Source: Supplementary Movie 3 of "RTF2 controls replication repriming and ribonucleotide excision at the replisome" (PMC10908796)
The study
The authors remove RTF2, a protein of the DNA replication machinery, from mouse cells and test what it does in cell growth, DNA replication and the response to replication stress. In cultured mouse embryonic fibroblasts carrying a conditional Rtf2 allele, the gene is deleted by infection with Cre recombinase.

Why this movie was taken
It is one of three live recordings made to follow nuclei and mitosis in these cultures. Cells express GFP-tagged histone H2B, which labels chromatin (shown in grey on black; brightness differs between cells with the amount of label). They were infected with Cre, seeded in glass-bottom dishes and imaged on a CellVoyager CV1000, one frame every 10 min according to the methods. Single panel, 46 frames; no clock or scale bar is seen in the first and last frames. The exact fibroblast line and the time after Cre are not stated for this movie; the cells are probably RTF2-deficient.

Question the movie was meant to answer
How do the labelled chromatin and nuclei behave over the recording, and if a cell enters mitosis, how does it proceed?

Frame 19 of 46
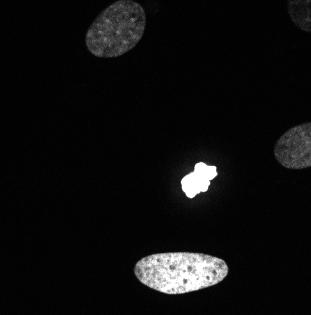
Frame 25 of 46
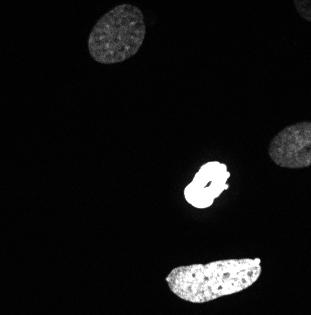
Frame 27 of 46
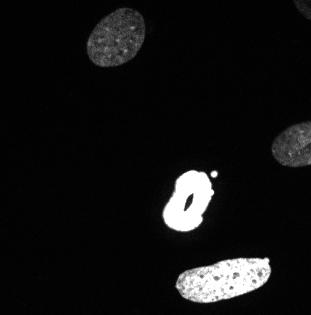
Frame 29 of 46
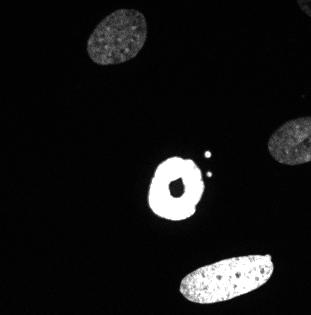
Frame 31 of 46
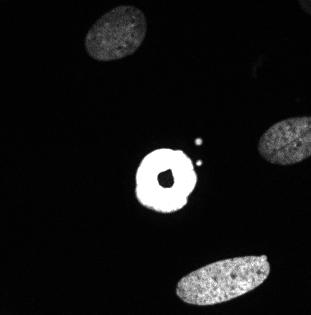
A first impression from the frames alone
An undivided chromosome set re-forms as a lasting ring nucleus whose hole closes to a slit and reopens. Frames: a compact, solid-looking mass (19) becomes a ring with an open hole by the next frame (20). The hole narrows almost to a slit (24-27), reopens and widens, and stays open to frame 45 while the ring grows almost threefold. In 20-22 the outer rim is smooth but the inner rim is angular, whereas the earlier rosette (13-17) had arms pointing outward. Known: doughnut nuclei can arise when chromosomes are arranged around unseparated centrosomes. Inference: the envelope closed around chromosomes arranged about a microtubule focus, and the hole is a true channel that survives strong squeezing. The background does not predict a ring from loss of a replication factor, so it may point to a spindle-pole defect downstream of replication trouble.

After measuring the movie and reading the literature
Failed cell division leaves a lasting ring-shaped nucleus
In one mouse cell lacking RTF2, chromosomes that fail to separate re-form as a single ring-shaped nucleus whose hole looks narrower for a while and then wider; the authors already show this same cell as a 'donut'.

Untested first: these data have no spindle, centrosome or envelope marker, no depth and no ring counts by genotype. Why the ring forms, and whether RTF2 loss causes it, cannot be tested here.

What is seen is real. The bright cell keeps its chromosomes in one rosette-like mass after envelope breakdown at about frame 12, shows no anaphase, and is a ring from frame 20 to 45. Of four mitoses followed from entry to exit in the three movies, this is the only one that ended as an undivided ring. Its hole shrinks from 80 to 14 px at frame 25 and widens to 399 px. The dip appears at five thresholds, but at frame 25 the size depends on threshold (3-25 px), so near-closure and full closure cannot be told apart.

A blur fitted outside the ring predicts the hole's brightness to about 3 grey levels in 25 of 26 frames, so no chromatin need lie across it. Movie 2 has a better-exposed ring nucleus with a hole near background, which enters mitosis.

Two parts of the first reading weaken. The 3.2-fold growth is ordinary: normal daughters in Movie 1 grow 3.8- and 5.9-fold. And 'strong squeezing' is not established. A shallow waist and a hole wider than a rigid tilted torus predicts favour deformation, but that model is also short when the ring is face-on, and the long axis stays near 66-72 px while the short axis catches up, as a growing ring turning face-on would do. I hold the two about equal. 'Solid to ring' may also be partly a turn, since the frame 19 mass is as long as the ring is wide.

The spindle-pole idea is partly supported by analogy only. Excess TPX2 gives doughnut nuclei around microtubules, and farnesyltransferase inhibition is said to act through unseparated centrosomes. But one Movie 2 cell forms a hollow prometaphase ring and still divides, and Supplementary Fig. 2j row 4 shows one ring daughter after segregation.

The source paper has the main point: its caption says the cell does not divide and forms a 'donut', and Supplementary Fig. 2j row 3 shows this cell. Those labels imply about 5 min per frame against 10 in the methods, so durations are given in frames. Fig. 1 has no live nuclei. Toroidal nuclei are an established marker of chromosomal instability.

What is left as new is small: the apparent narrowing and reopening of the hole in one cell. 3D imaging with tubulin, centrosome and lamin markers, with ring counts in deleted, Cre-only and rescued cells, would settle it.

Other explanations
1. Chromosome ring around a bipolar spindle that slipped out of mitosis with its hole kept. For: a hollow prometaphase ring in a cell that divides; frame 19 could be an edge-on ring or plate. Against: irregular rosette in 13-17. Likelihood 0.35; not separable from a monopolar spindle without tubulin. 
2. Slit is a growing, tilted ring turning face-on. For: long axis does not shorten again (64-68 px at 26-27, 66-72 px at 28-35) while the short axis catches up; slit and outline share an axis. Against: waist in 26-27 and hole wider than a rigid torus predicts, though that model is also short by 3-7 px when the ring is face-on. Likelihood 0.45, alone or with deformation. 
3. Abortive cleavage furrow pressing on the ring. For: waist. Against: no furrow in the cell glow at high gain, a poor outline. Likelihood 0.2. 
4. Cup, nucleolus or vacuole, not a through-hole. For: no z; a neighbouring interphase nucleus gains a dark hole at frame 35 (144 px; minimum 10, median 62), so a dark hole need not come from mitosis. Against: glare alone predicts the hole level; the unsaturated Movie 2 ring has a hole minimum near background. Likelihood 0.15. 
5. Anaphase between 19 and 20 with sets falling back together. For: coarse sampling. Against: one mass 25 px wide in 19, cell glow 3706 then 3720 px. Likelihood 0.07.

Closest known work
Nearest: PMC10908796, the source (text passages, supplement passages, Figs 1 and S2 opened). Same cell, same donut outcome. What is left: the hole's apparent narrowing and reopening in one cell. 
PMC7072206 (passages opened): excess TPX2 in RPE-1 gives doughnut-shaped chromatin around astral microtubules from telophase, and doughnut nuclei often with centrosomes inside. Same: ring made at mitotic exit. Differs: after segregation, known cause. 
PMC8307450 (passages opened): farnesyltransferase inhibitor gives donut nuclei and micronuclei, attributed to a centrosome separation defect citing Verstraeten 2011 PNAS (not opened). Same: shape, micronuclei. Differs: drug. 
PMC10822581 (passages opened): toroidal nucleus as a chromosomal instability marker with a void containing cytosol; cites Almacellas 2021 (not opened). 
PMC12669695 (passages opened): Aurora A loss makes segregated chromosomes bend around NuMA-rich poles; no toroid or donut term found. 
PMC13672370 (passages opened): mitotic slippage gives soft, variably deformed tetraploid nuclei; passages returned do not describe rings.

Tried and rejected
Loop or splice: only frame 46 is out of order. Missed division: not supported. Special growth of the ring: rejected, normal daughters grow more. Pure tilt as cause of the slit: first thought disfavoured; after the torus test and the long-axis plateau it stays open. Furrow: looked for at gain 9, none seen. Growth track in Movie 2: discarded, area jumps from 3354 to 5431 px where nuclei touch. Movie 2 ring areas are cut by the frame edge, so only its hole level is used. Absolute timing: abandoned, Fig. S2j and the methods differ about twofold. Integrated intensity or ploidy: not usable, saturation. Searches for ring nuclei with Eg5, separase or replication stress gave no closer case in titles and openings. Not runnable: tubulin, centrosome, lamin, z-stacks, ring counts by genotype.

